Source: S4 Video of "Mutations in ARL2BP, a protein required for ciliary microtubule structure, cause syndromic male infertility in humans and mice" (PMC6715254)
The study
The authors examine patients with mutations in ARL2BP (ADP-Ribosylation Factor Like 2 Binding Protein), a protein found at the connecting cilium of photoreceptors, and mice in which the Arl2bp gene is knocked out. They look at several tissues and cell types that carry cilia or flagella.

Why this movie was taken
It is part of a check of the cilia of the airway, which carries multi-ciliated cells. The trachea was dissected from an Arl2bp knockout mouse and placed on a glass-bottom dish filled with PBS containing microbeads; movement of the beads reports fluid flow. It is live imaging, a single greyscale panel with no fluorescent marker mentioned; the image looks like transmitted light, but the exact optics are not stated. A wild-type trachea (S3 Video) and another knockout recording (S5 Video) were filmed the same way. The file has 40 frames; no clock or scale bar is visible in the frames supplied, and frame interval and scale are not given.

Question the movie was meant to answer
Do tracheal cilia of the knockout mouse move, how do they move, and what happens to the beads in the surrounding fluid?

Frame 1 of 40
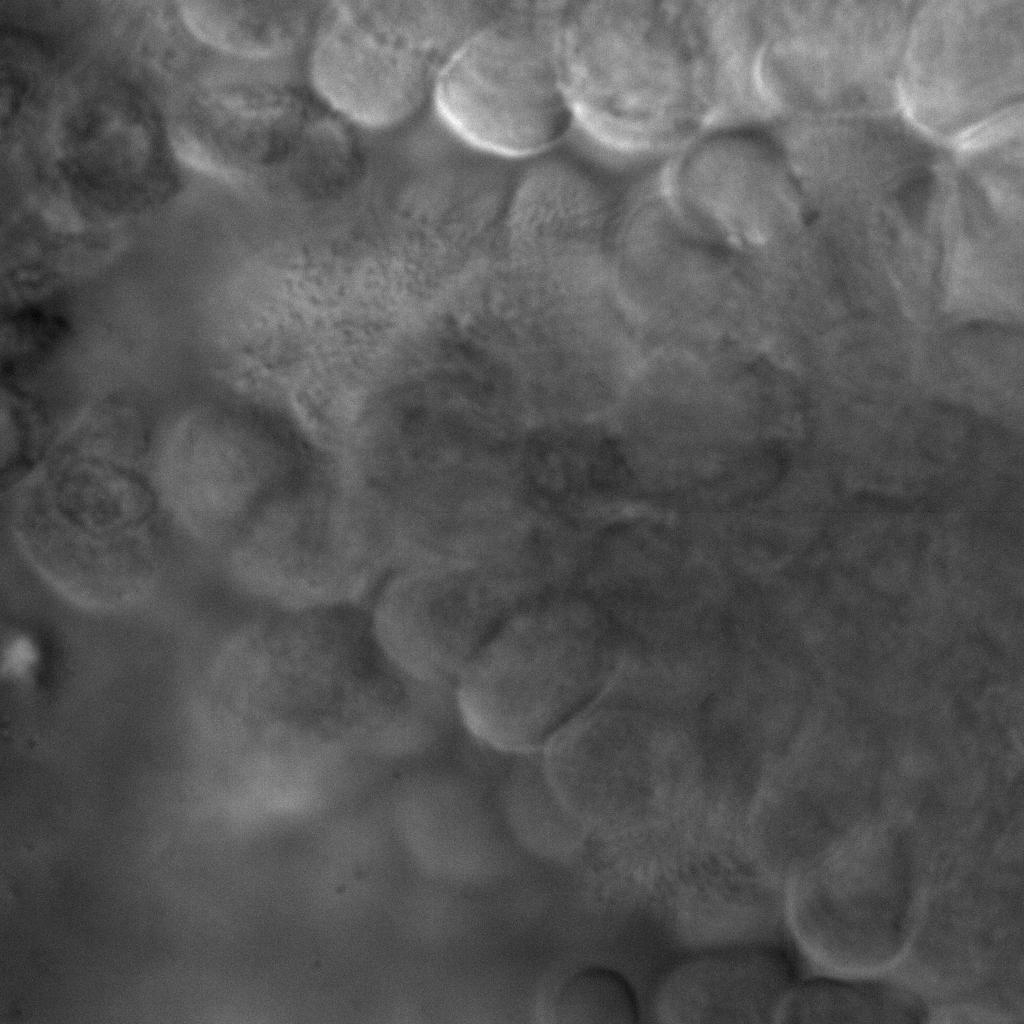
The luminal surface of a mouse trachea, a mixed epithelium, lies exposed in bead-laden PBS. Two cell types seem recognisable. Multiciliated cells probably carry the stippled, finely bristled patches, one broad field in the close-up and a smaller tuft near the lower edge of the tissue, where many closely packed cilia are seen end-on or obliquely. The smooth, bulging domes between and around them are probably secretory (club) cells, though some could be swollen or loosened by dissection.

In normal airway, each multiciliated cell bears a few hundred motile cilia. Axonemal dyneins burn ATP to slide the microtubule doublets, and the resulting bend gives a fast effective stroke and a slower recovery stroke. Because basal bodies share one orientation, neighbouring cilia push fluid and mucus the same way, toward the larynx.

The experiment asks whether this machinery still works without ARL2BP, a partner of the small GTPases ARL2 and ARL3 that is found at the photoreceptor connecting cilium. Here the knockout cells appear to have built cilia in abundance, so loss of the protein has not abolished ciliogenesis. Whether they beat, and in concert, one still frame cannot say. Small dark specks in the open fluid beside the tissue may be the beads, whose travel will report flow.

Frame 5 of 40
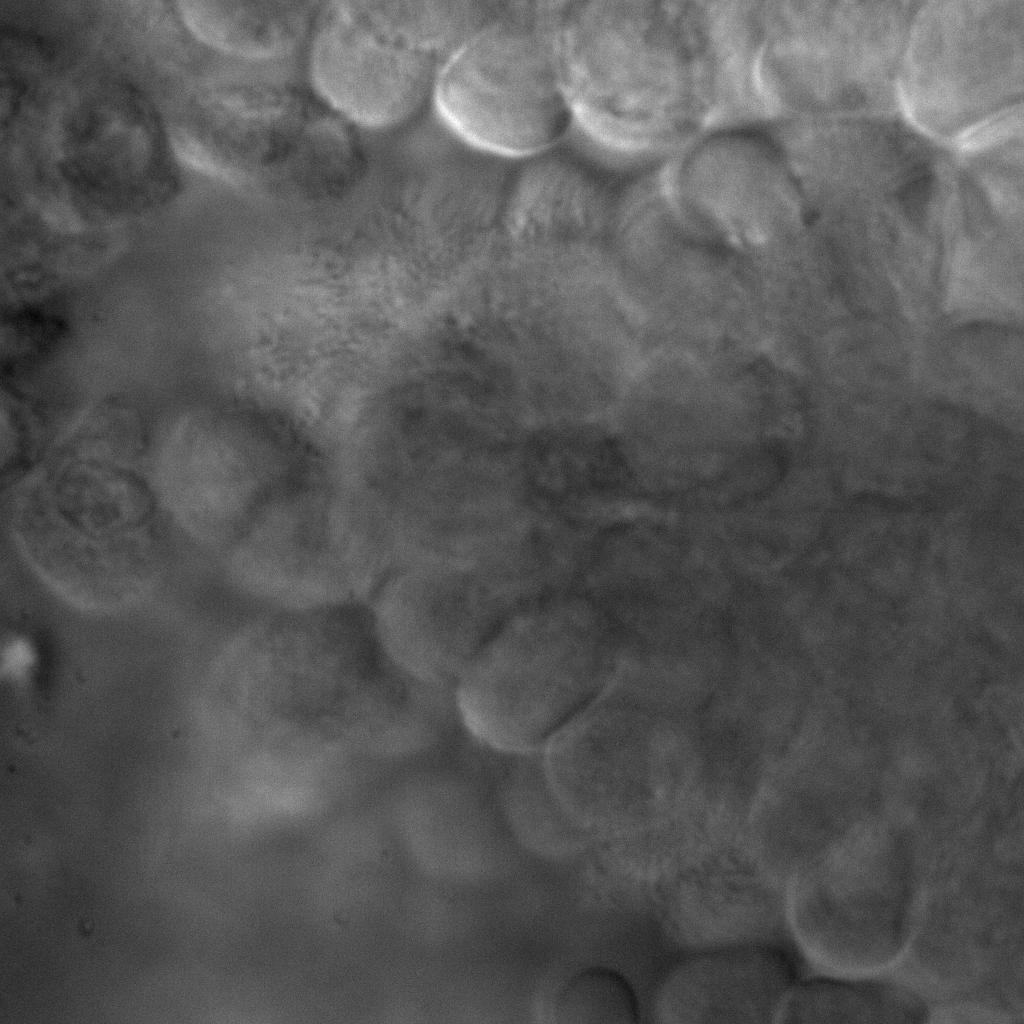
The knockout cilia are moving: the bristled field rearranges in every frame while the rounded cells around it hold their position, so the tissue is not simply drifting. Cilia seen as dots turn into short curved streaks and then dots again, as expected when shafts swing between upright and bent-over postures. The lower tuft also changes shape. The likely motor is axonemal dynein sliding doublets against each other, so the cilia of these cells can apparently move without ARL2BP. Neighbouring cilia lean together in places, hinting at local coordination, but frequency and stroke direction cannot be read because the frame interval is unknown and beating may be undersampled.

One small dome above the main field now shows a fringe of parallel shafts, so it is probably multiciliated; not every dome is secretory, as I had suggested.

Specks in the open fluid, probably beads, change place from frame to frame, but those that can be paired step in differing directions and average to no detectable drift. So far they report diffusion more than flow.

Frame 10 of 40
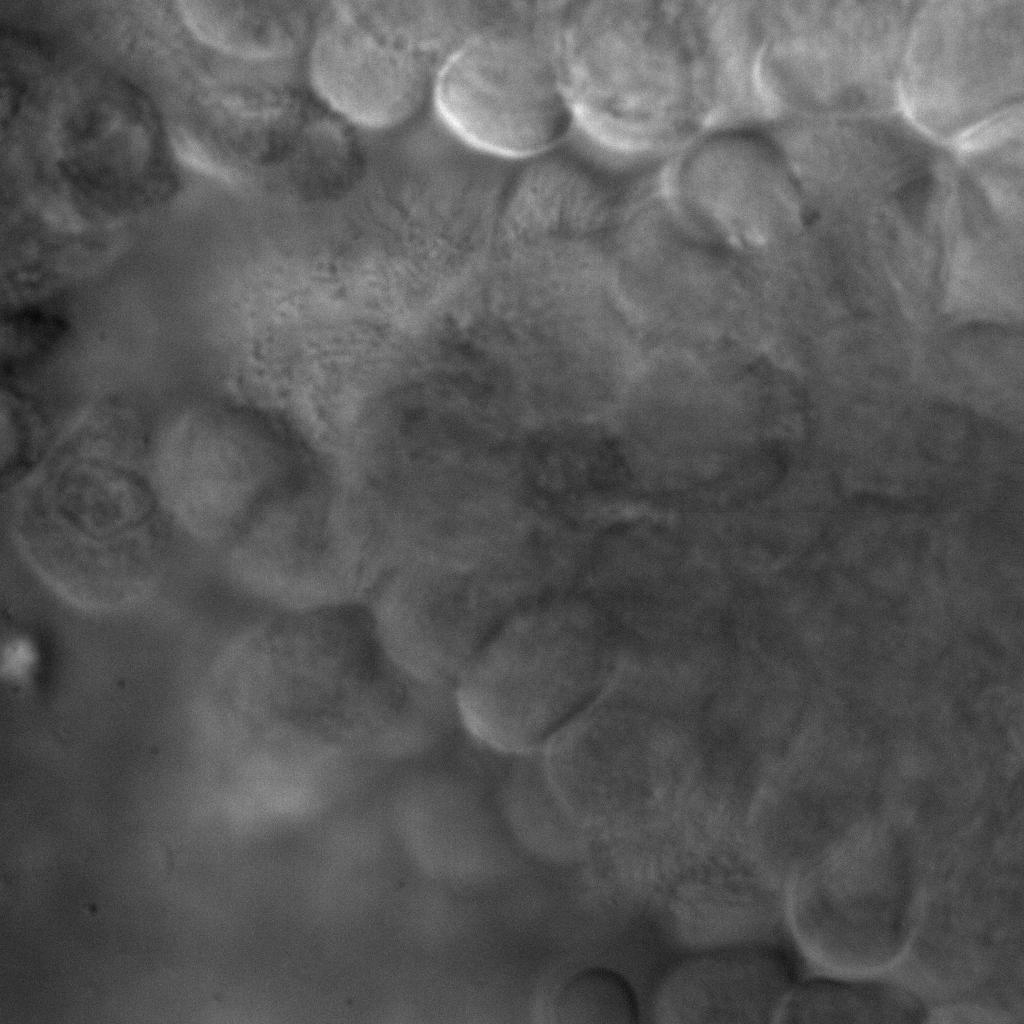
The knockout cilia keep beating without pause, and the motility extends over several cells. Along the upper margin of the main field, shafts lie blurred or foreshortened at first, then splay into a fan of long streaks, then tilt again, while the cell bodies stay put. The small dome beside it repeatedly changes the slant of its fringe, which strengthens its reading as a multiciliated cell. Fine parallel shafts also come and go in a cleft between rounded cells below, probably another ciliated apex seen from the side.

Neighbouring shafts often share a slant, but the fan holds several angles at once. That could be metachrony, in which each cilium lags its neighbour through hydrodynamic coupling, or imperfect alignment; these samples cannot separate them.

The open fluid still shows no shared direction: one probable bead only jitters around nearly the same place, while other specks step different ways or appear and vanish. Transport there may be weak, perhaps because the beads are far from the cilia or close to the glass.

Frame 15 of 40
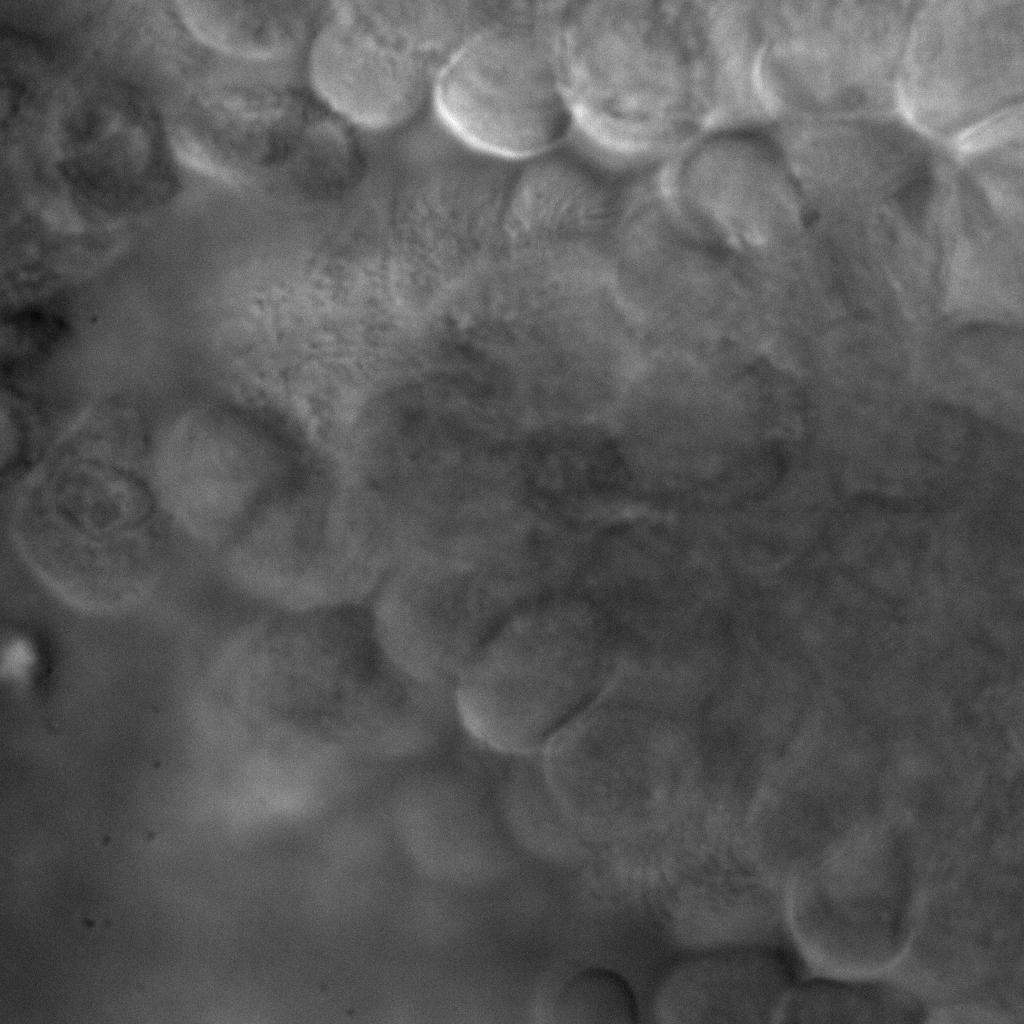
The knockout cilia go on beating with no sign of stalling, and single cells now show how far their shafts swing. On the small domed multiciliated cell, the fringe stands fairly upright as a row of parallel shafts, then divides: one group stays steep against a flank while the rest lie almost flat across the apex. Such a swing suggests that dynein-driven bending is large in these cells and not just a twitch. Shafts stay roughly parallel within each group but not between them, so cilia sharing one apex can be at different points of the stroke. The main field passes between dots and streaks in patches, so its cilia are not all in the same phase.

Fluid near the tissue moves only modestly. Three specks that are probably the same beads have each shifted slightly in the same direction, away from the main ciliated field, by a small fraction of a cell width; one also wandered sideways and back. Other specks do not share that shift, so diffusion could explain it as well as a slow drift.

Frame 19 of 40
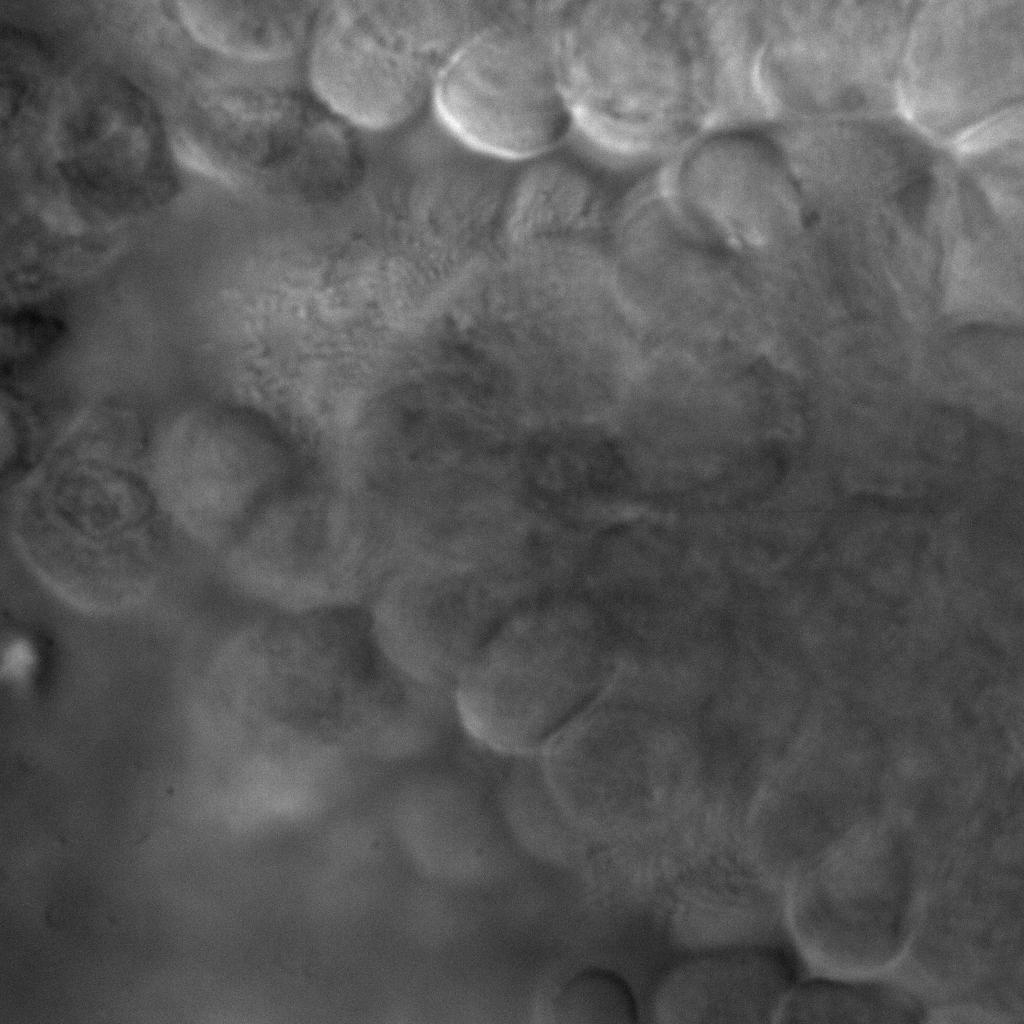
The knockout cilia keep beating, and their shafts now show real bends as well as changes of slant. Along the upper margin of the main field they pass from mostly dots to a splayed fan, then to long, curved, roughly parallel streaks, and finally to short, dotted rows. Curvature along a shaft is what dynein activity produces when it is switched on and off at different points along the axoneme; rigid rods rocking at the base would stay straight. Whether a given curve belongs to the effective or recovery stroke cannot be told. The small domed cell's fringe again changes slant from frame to frame while its body stays put.

The beads show no fast stream, but two can be followed. Both move away from the epithelium into the open fluid, one by about four tenths of the domed cell's width over these frames and the other by about half as much, while several other specks fade, probably by leaving the focal plane. A weak local drift could do this; with so few beads, a run of diffusive steps could too.

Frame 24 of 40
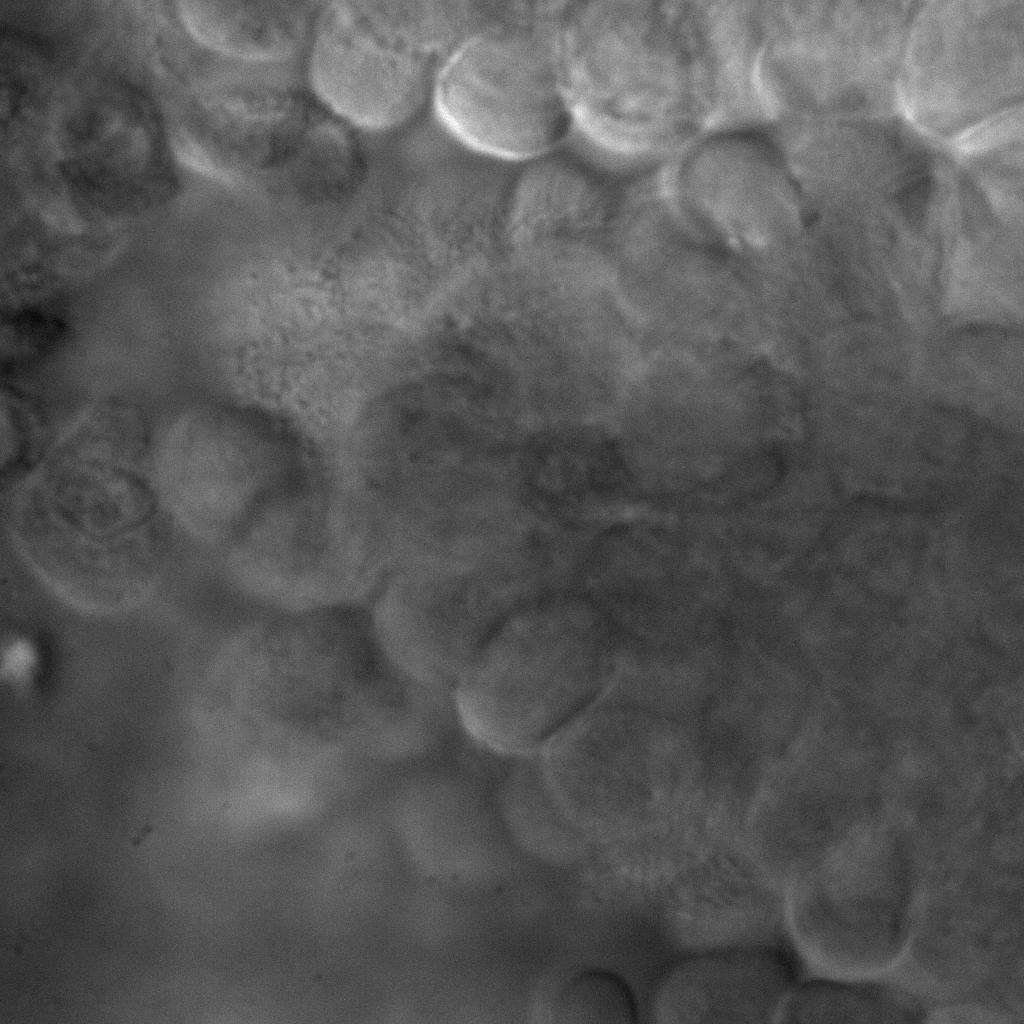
The knockout cilia keep beating, and the main field now hints at a rhythm. Near its centre, cilia lie over as fine parallel streaks, break into dots and short marks, lie over again in much the same direction, then end largely as dots. Returning to similar postures fits a repeating bend cycle better than random flailing, and a shared lean direction suggests that neighbouring cilia bend in similar planes. The apparent period of a few frames cannot be taken as the beat period, because sampling may skip whole strokes. The lower tuft also splays and regathers, so beating persists in separate patches while the cell bodies hold still.

In the open fluid, a short, thread-like body lies slanted, then shortens to two or three dark dots as it turns and a probable bead settles beside it. The thread is possibly a shed cilium or other debris, and it stays almost in place, which argues against a strong current there. A bead nearby nevertheless steps away from the epithelium over three frames by about four tenths of a cell width. Neither object lies close to the beating surface, so this does not show failed transport.

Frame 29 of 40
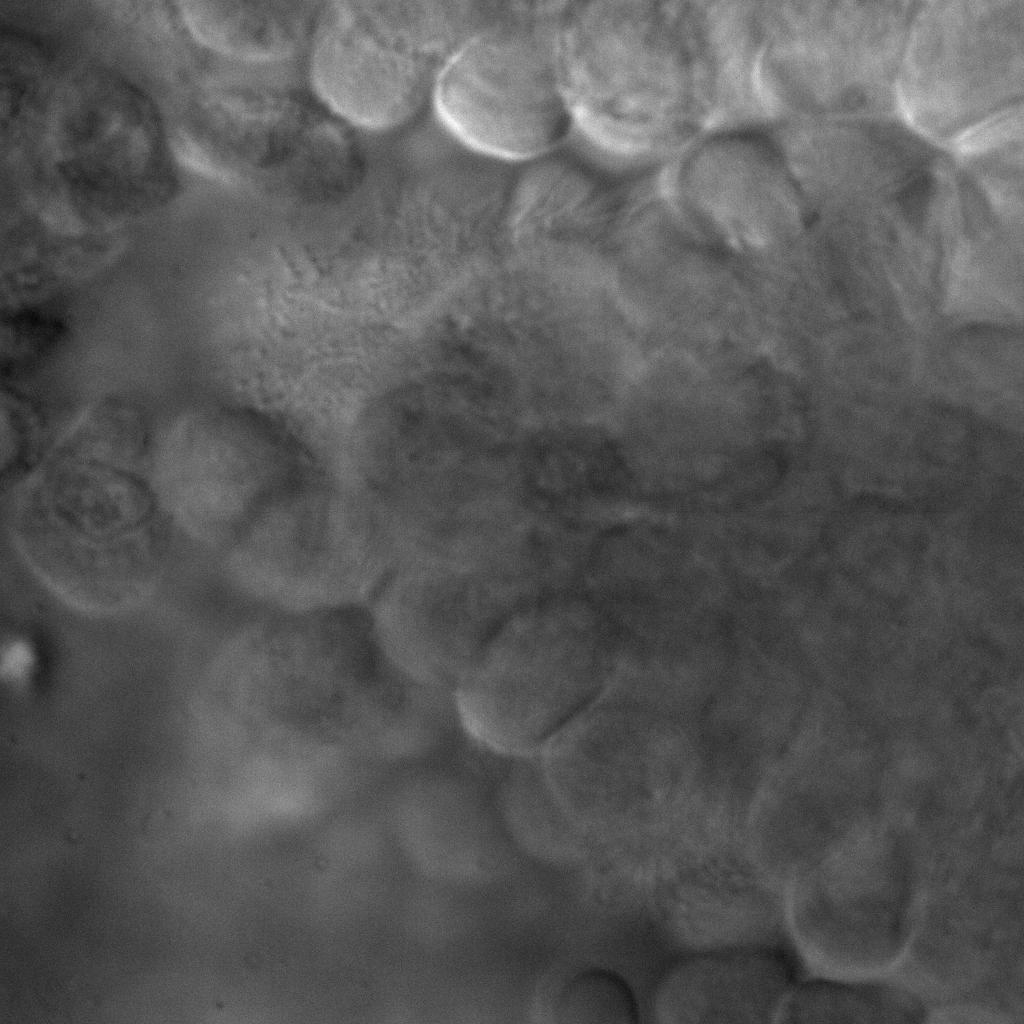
The knockout cilia are still beating, and neighbouring parts of the main field now occupy different phases of the stroke at once. Its centre starts mostly as dots, with shafts seen nearly end-on. By the last frame, shafts near the upper left edge form short slanted streaks, the centre lies over in fine, roughly parallel lines, and the lower edge still looks stippled. Such patches, similar within and different between, would fit metachronal coordination, but I cannot follow a wave crossing the field, so differences in cilium orientation or focal height could also explain them. The small domed cell's fringe stands fairly upright midway, then leans over again, its shafts roughly parallel.

The paired dots in the open fluid hold their place for several frames and then come apart: a small bead-like speck separates to one side, and the thread turns and shows as a short hooked line. It probably tumbles by Brownian motion, with little current to carry it off. Isolated specks beside the cilia show up too briefly to track, so flow close to the beating surface, where pumping should be strongest, remains unmeasured.

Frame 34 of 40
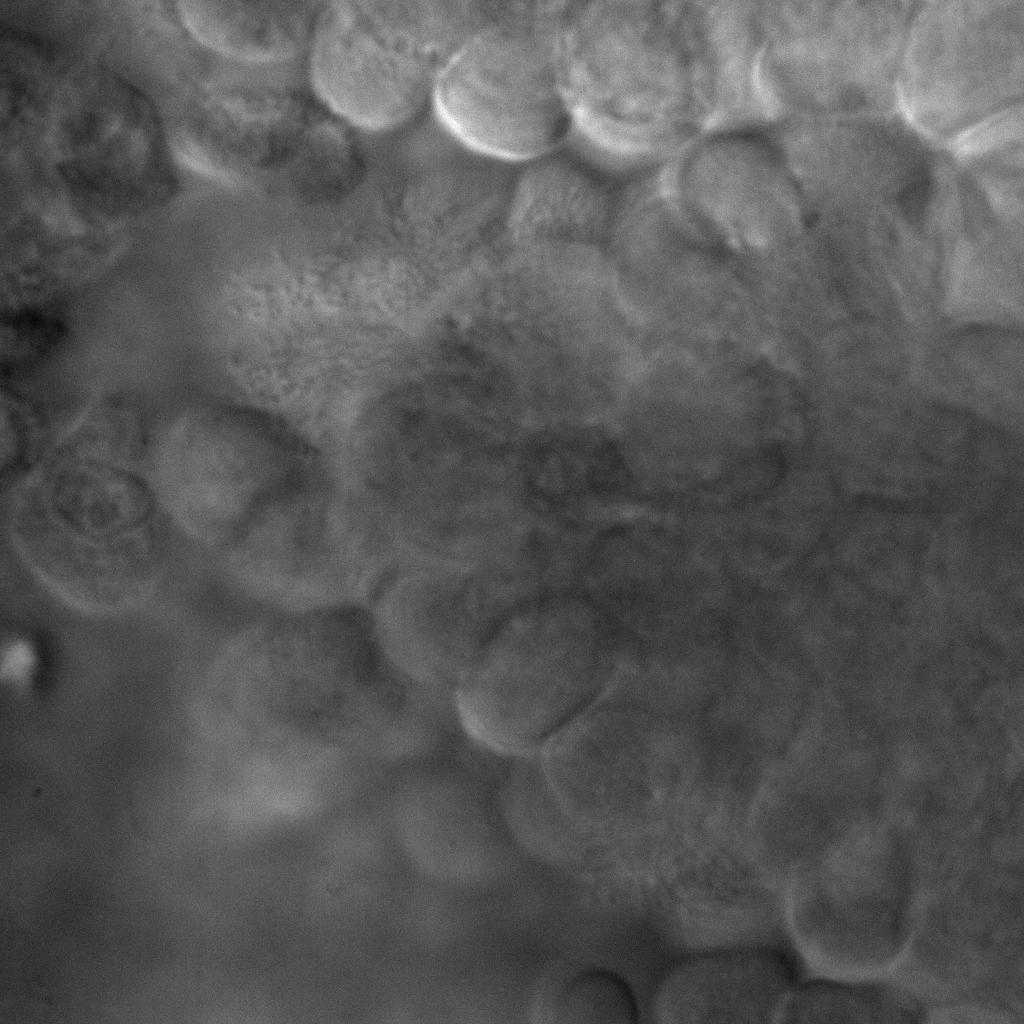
The knockout's multiciliated cells keep beating, and the small domed cell gives the clearest side view yet of part of a stroke. Its cilia lie slanted across the apex at first, then appear as a curved, spread fringe, and stand nearly upright and roughly parallel in the last two frames, while the cell itself stays put. That range of postures again fits dynein-driven bending along much of the shaft, although this could be one slow swing or samples from several strokes. The neighbouring upper margin of the main field forms long curved streaks midway, then returns to shorter marks, so the two groups are not simply moving in step. Cilia at the lower tuft are also still rearranging.

The free thread in the open fluid now lies in the focal plane as a slender, gently curved filament, about as long as the shafts on the domed cell. A shed cilium would look like this, but debris or a bacterium cannot be excluded. It turns without travelling far, so the fluid around it is nearly still. A probable bead just beside the main field also stays nearby for about three frames, shifting only a fraction of a cell width before it is lost. Its depth is unknown, so pumping at the ciliary surface remains unproven.

